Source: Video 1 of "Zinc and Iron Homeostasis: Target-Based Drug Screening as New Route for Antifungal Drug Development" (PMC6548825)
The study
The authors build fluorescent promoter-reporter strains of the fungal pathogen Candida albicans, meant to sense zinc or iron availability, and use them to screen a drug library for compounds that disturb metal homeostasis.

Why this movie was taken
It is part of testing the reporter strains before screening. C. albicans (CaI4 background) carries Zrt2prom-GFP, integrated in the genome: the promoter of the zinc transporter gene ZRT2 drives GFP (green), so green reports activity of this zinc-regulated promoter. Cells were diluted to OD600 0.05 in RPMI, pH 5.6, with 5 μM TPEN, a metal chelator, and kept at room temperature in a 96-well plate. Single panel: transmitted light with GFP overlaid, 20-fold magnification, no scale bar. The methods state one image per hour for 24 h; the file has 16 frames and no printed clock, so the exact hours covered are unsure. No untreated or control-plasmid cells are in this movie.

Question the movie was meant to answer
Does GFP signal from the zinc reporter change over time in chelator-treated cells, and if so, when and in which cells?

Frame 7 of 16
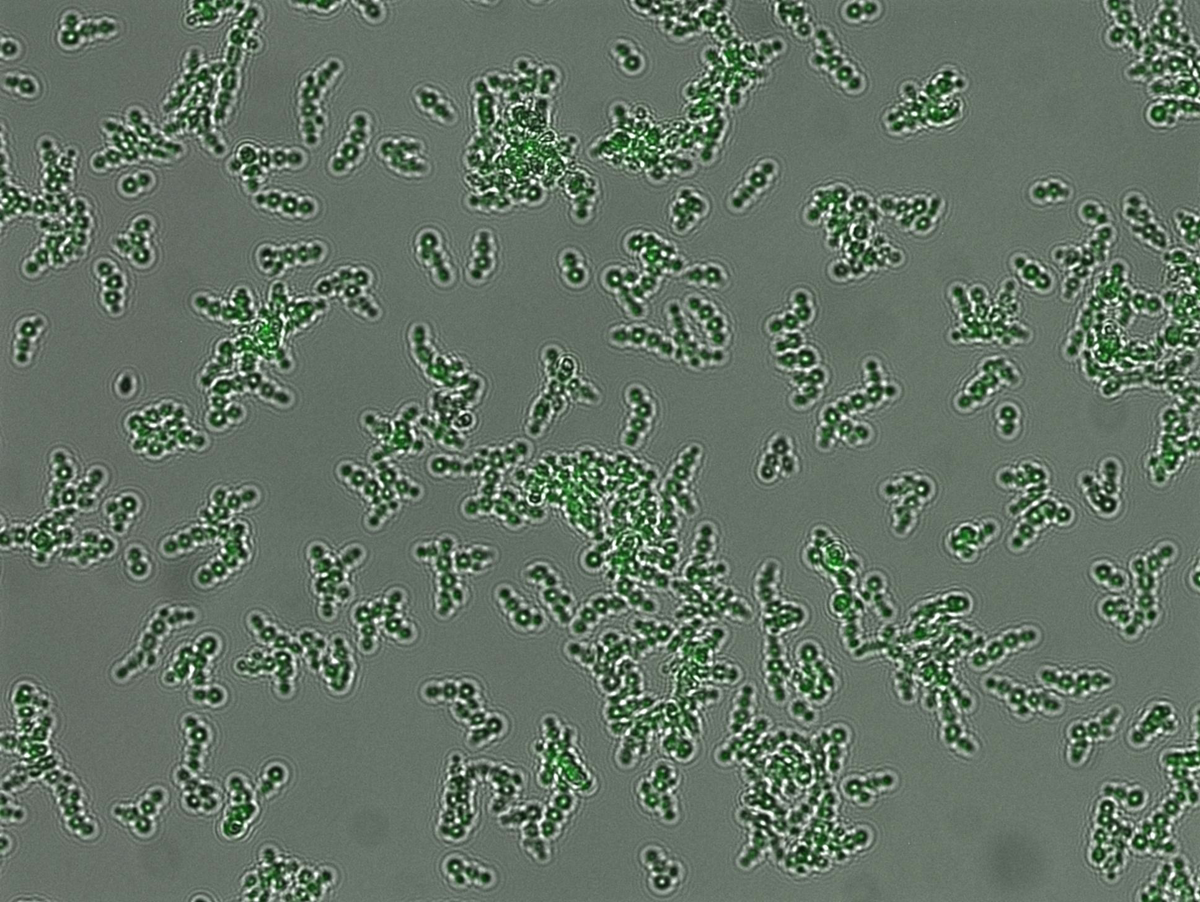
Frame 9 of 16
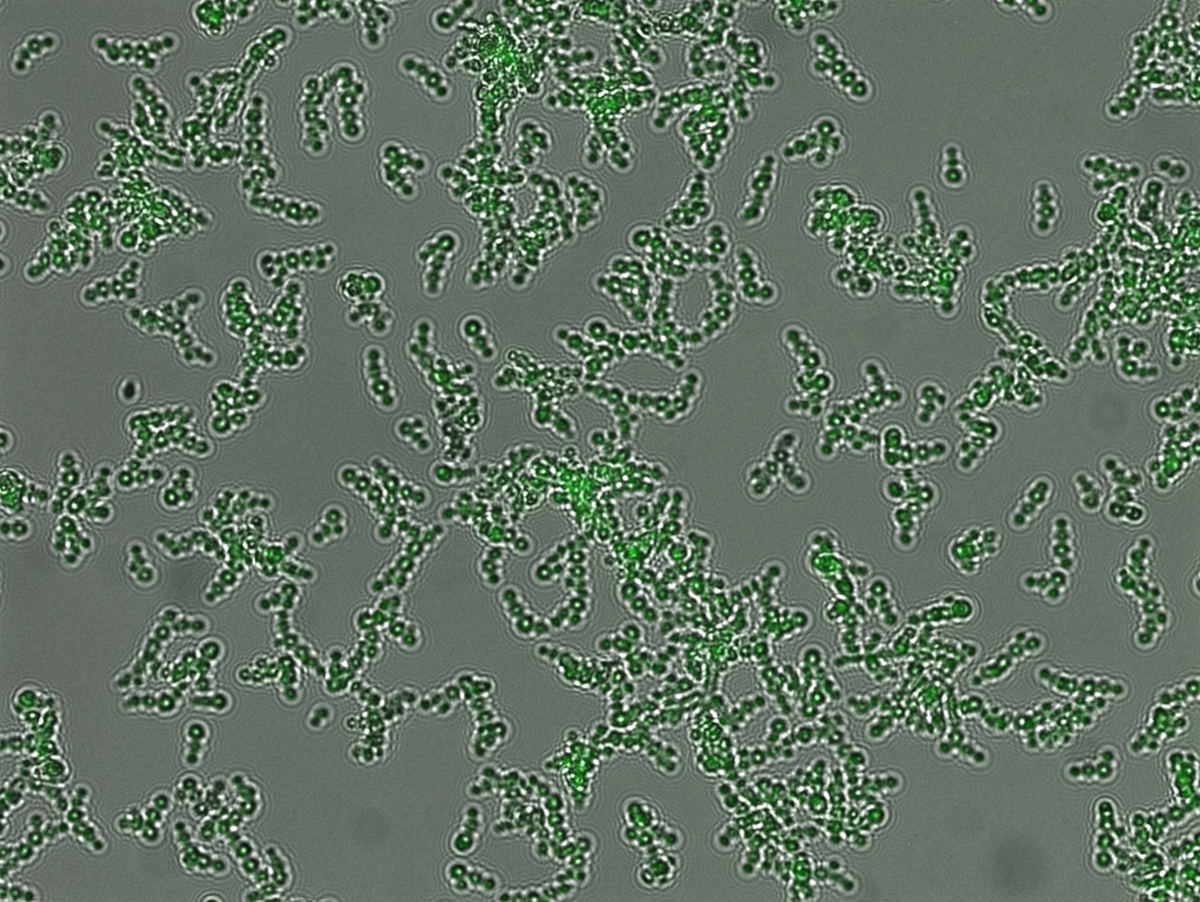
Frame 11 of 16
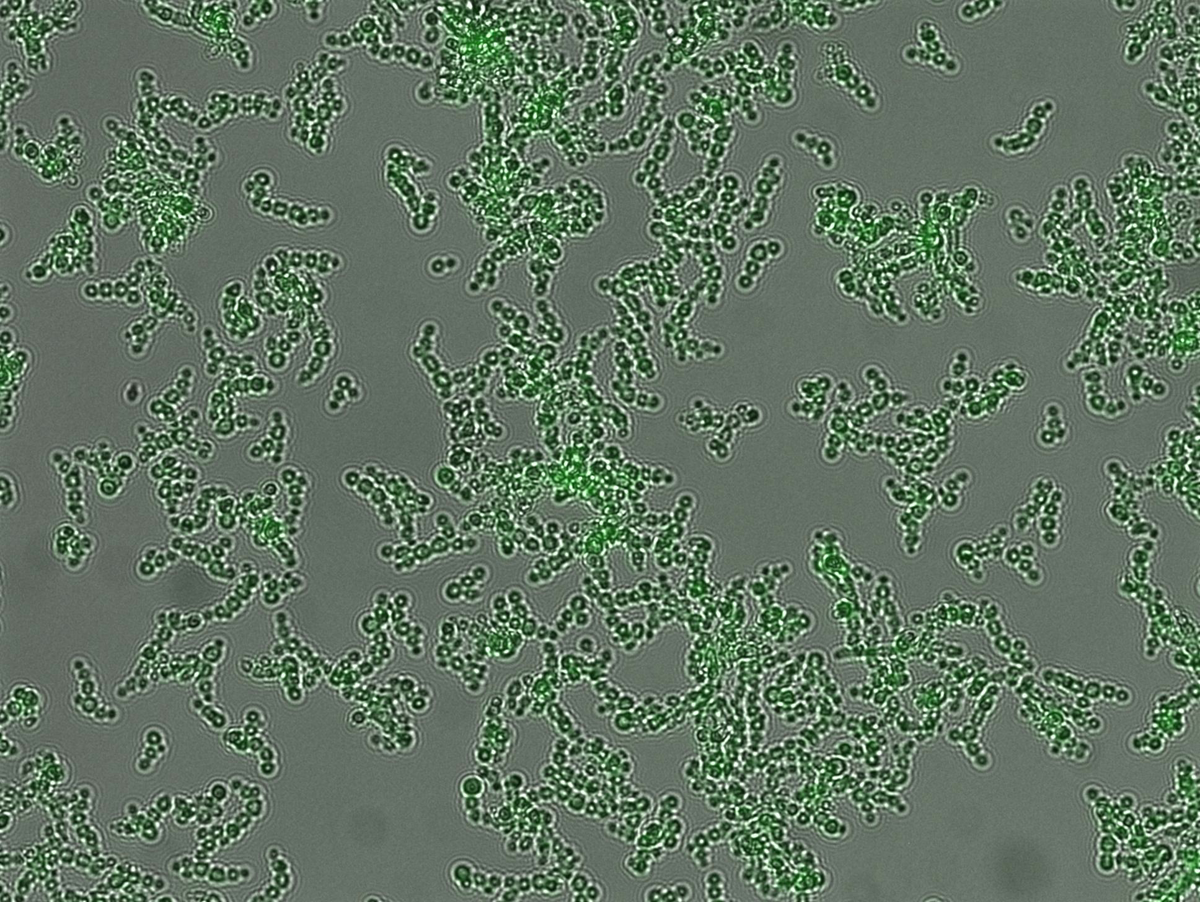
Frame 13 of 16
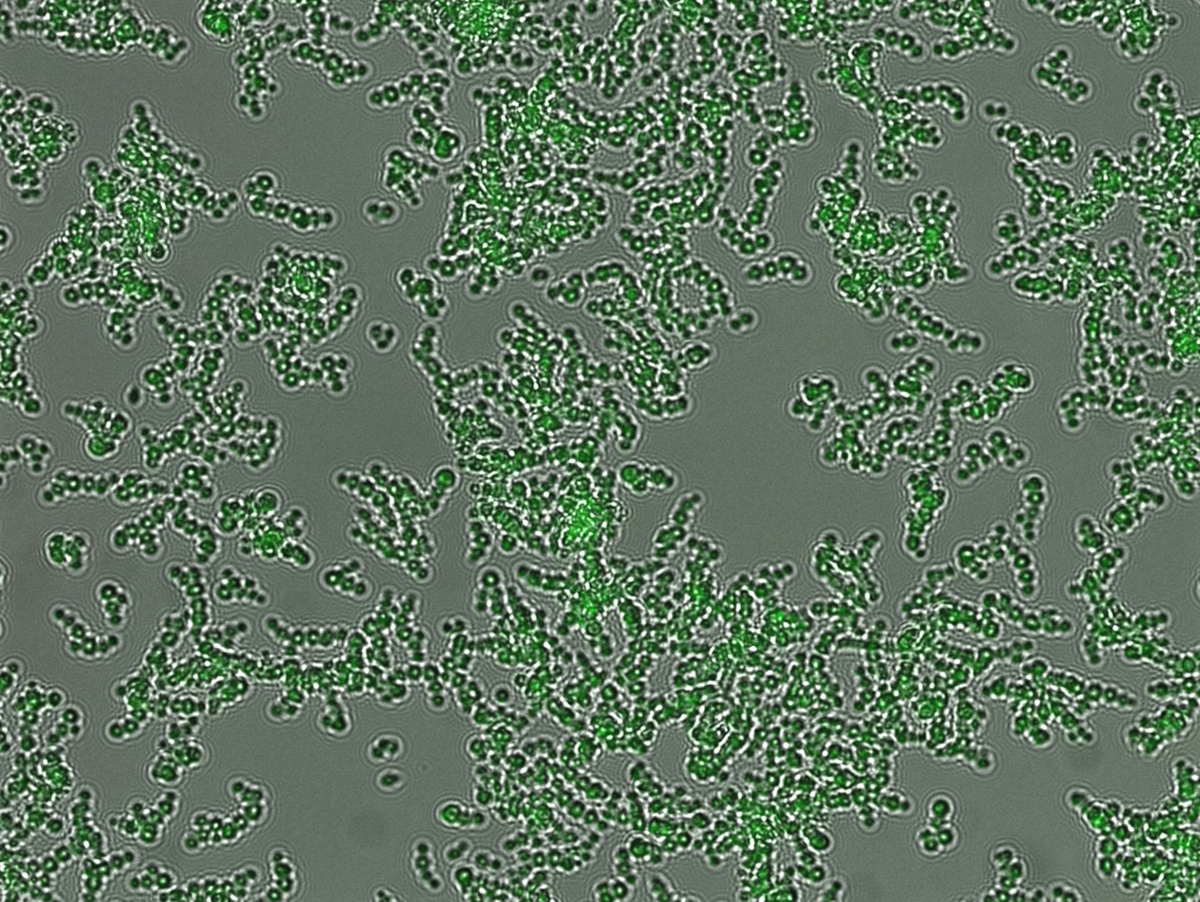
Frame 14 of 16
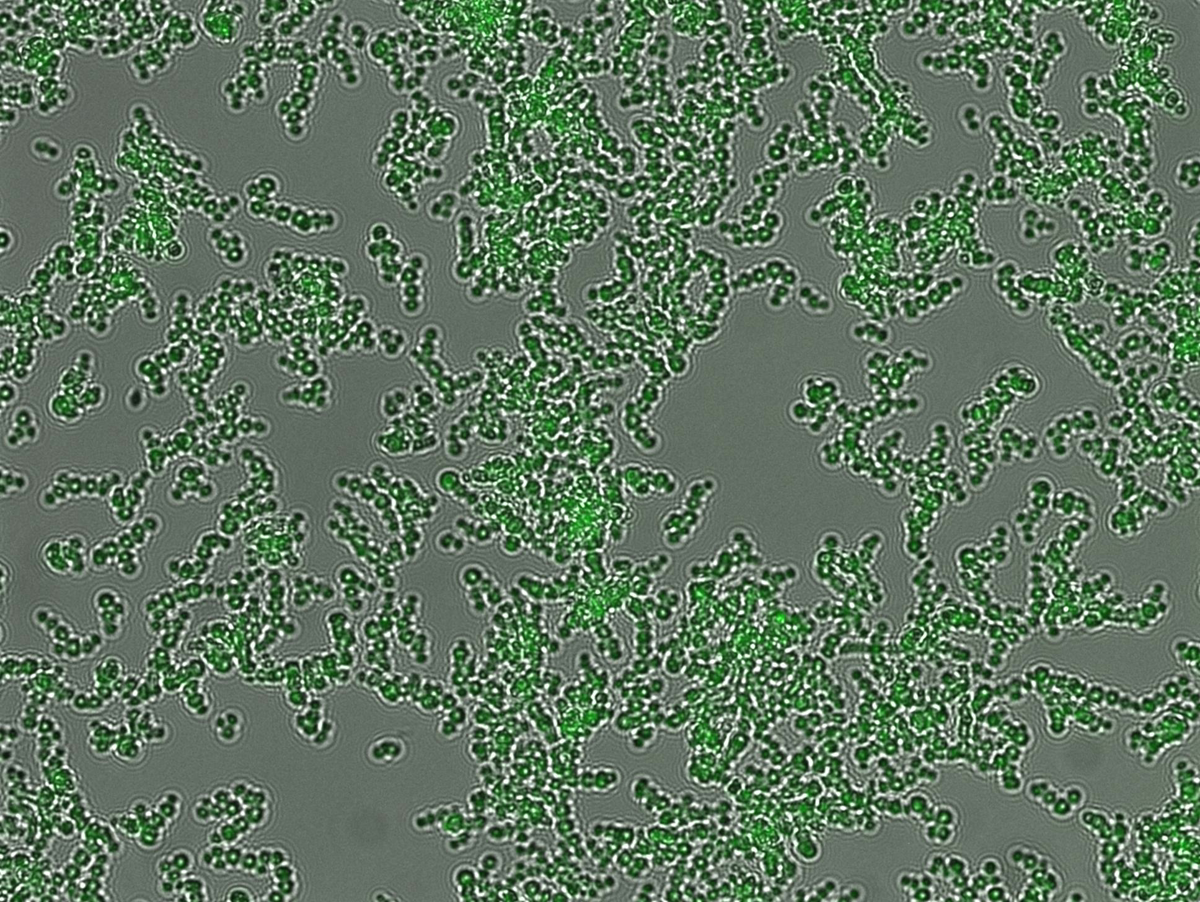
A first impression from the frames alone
Reporter output per cell may be a pulse that fades, hidden behind a level GFP signal. The notes estimate that GFP in comparable cells rose by about a third from frame 7 to 9 while cell number grew by roughly 24% per frame. By the end GFP was level while growth was about 5% per frame. If GFP is stable, production per cell is the change in GFP plus growth rate times GFP. That gives roughly 0.35-0.4 of the frame-7 signal per frame at frames 7-9, but only about 0.05-0.1 at frames 14-16. A level signal with slowing growth would then mean output fell several-fold, not that zinc-starvation signalling was sustained. Zap1 could be partly switched off again as zinc is retained or recovered, or the cells could be losing general protein-synthesis capacity. The arithmetic is crude: settling cells inflate growth, and focus and autofluorescence shift the signal.

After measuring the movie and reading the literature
Zinc-reporter output per cell falls as growth slows
In the one movie of chelator-treated Candida yeast carrying a zinc reporter, the estimated new green protein made per cell falls roughly two-fold while total green keeps rising, but cell growth slows even more, so this does not show that the zinc-starvation signal was switched off.

The decisive tests - ZRT2 mRNA, destabilised GFP, a constitutive reporter in the same cells, measured GFP turnover - cannot be run here. What follows concerns one Zrt2 movie and an estimate that assumes stable GFP.

Seen: field-wide GFP accumulates almost linearly from frame 7 to 16, about 1.0-1.1 million units per frame, while detected cells double from 1314 to 2699. Output per cell therefore falls, from 774 (frames 5-8) to 664 (7-10) to 384 (13-16): late/early 0.50 (about 0.38-0.63) or 0.58 (0.40-0.80). It falls in 22 of 24 tiles against frames 5-8, but in only 17 of 24 against 7-10. Thinly layered cells give 0.38 (0.18-0.57) and 0.48 (0.19-0.79). The first reader's 4- to 7-fold is too large, because growth at frames 7-10 was about 12% per frame, not 24%. The signal was also not level from frame 9; thin-layer GFP per cell rose until about frame 14.

The fade survives plausible errors but not extreme ones. A GFP loss of 5% per frame leaves 0.67-0.74; about 20% would abolish it. Settling of 8% per frame would leave 0.67-0.93, but new isolated cells were about 1% or less.

The other movies calibrate this. Untreated Hap43-dTomato cells show a near shut-off: total red rises little while cells multiply. TPEN-treated Hap43-dTomato cells slow their growth similarly, yet output per cell rises about 1.7-fold, with only 4 of 24 tiles falling. So those cells did not lose protein synthesis in general.

In the zinc strain, growth fell more than output: late/early 0.23 (0.10-0.37) against 0.50. GFP made per unit of new cells rose field-wide, 2.19-fold (1.61-3.80), though in thin layers the change is not distinguishable from none (1.67, 0.88-3.01). The simplest reading, untested, is that chelated cells slow down and make less of most things while the zinc promoter holds its share. A ZRT2-specific turn-down remains possible, since the iron reporter behaves differently and budding-yeast ZRT2 is repressed in severe deficiency; strains, fluorophores and regulators differ.

The paper plots a related fact: Zrt2prom-GFP as fold of control peaks at 14 h and declines, described as a shrinking signal window. For the movies it says treated fluorescence 'steadily increased'. Figs 2, 4 and 7 and the table add no time course. A similar S. cerevisiae reporter peaked at 18 h.

Verdict: a real but modest fall in estimated output, probably tied to slowing growth. It is not evidence that zinc signalling was turned off.

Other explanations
1. Partial ZRT2-promoter down-regulation (about 15-20%): Zap1/Csr1 partly off, or repression at severe deficiency as in S. cerevisiae ZRT2 (PMC2535606). FOR: Zrt2 output falls while Hap43 rises at matched growth. AGAINST: field-wide output per new biomass rises; no mRNA; not known for C. albicans ZRT2. Untested.

2. General loss of protein-synthesis capacity (about 10% as sole cause). AGAINST: Video 2 cells under TPEN make more reporter per cell late. Strain, fluorophore, promoter differ; not tested in the Zrt2 cells.

3. GFP turnover or loss (about 10%). Tested: a loss of 5% per frame leaves a ratio of 0.67 (0.56-0.79) or, vs 7-10, 0.74 (0.60-0.92); at 10% the 7-10 contrast reaches 1.00 at its upper limit; about 20% per frame abolishes the fade. Real turnover unmeasured.

4. Measurement bias (about 10%). Settling: adding 5% per frame of settled cells in the early window weakens the ratio to 0.59 or 0.76; 8% gives 0.67 or 0.93. But only 0-16 new isolated cells per frame appear at 7-10, about 1% or less; arrivals landing on existing groups would be missed. Under-counting in piles would make the real fall larger. Clipping correction changes nothing. An unknown display gamma or late haze counted as background could mimic a fade; raw GFP images are not available.

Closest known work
NEAREST: PMC6548825 (source, opened) - same strain and chelator; fold signal peaks and falls; not growth-corrected. Left as new: only a growth-corrected estimate that output per cell about halves, in one movie, and its contrast with Hap43.

PMC3182986 (opened): S. cerevisiae ZRT1-promoter GFP, 5 uM TPEN; density-normalised GFP rises to a 3-fold maximum at 18 h. Other species and promoter; no synthesis rate.

PMC2535606 (opened): S. cerevisiae ZRT2 is induced by mild and repressed by severe zinc deficiency. Possible mechanism; other species, mRNA.

PMC5955600 (opened): C. albicans P_ZRT2-GFP is zinc-repressed; no time-resolved output in passages read.

PMC5694484 (opened): C. albicans P_PRA1-GFP high at each time point under zinc limitation.

PMC4333574 (opened): zinc limitation appears to ease late in infection, different cause.

PMC2688839 (opened): Zap1 binds and activates ZRT2; no dynamics seen.

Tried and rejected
CORRECTION to my first draft: I wrote that 5% GFP loss per frame could abolish the fade; the test shows it only weakens it (0.67-0.74) and about 20% is needed. I also called the Video 2 growth match 'exact'; it is similar (mu 0.176 to 0.038 vs 0.182 to 0.041).

Results against my reading: 7 of 24 tiles do not fall vs frames 7-10; thin-layer output per unit growth does not differ from constant; count setting b gives late mu near zero.

Rejected measures: isolated groups only (5 or fewer after frame 8); cell-centre brightness (focus-dependent); fixed background (unusable in frames 1-2 and where tint drifts in Video 2); count settings b and c (pick up halo fringes; range only). No repeated or spliced frames seen in frame differences and shifts. Searches for a time-resolved ZRT2 pulse in C. albicans found none.

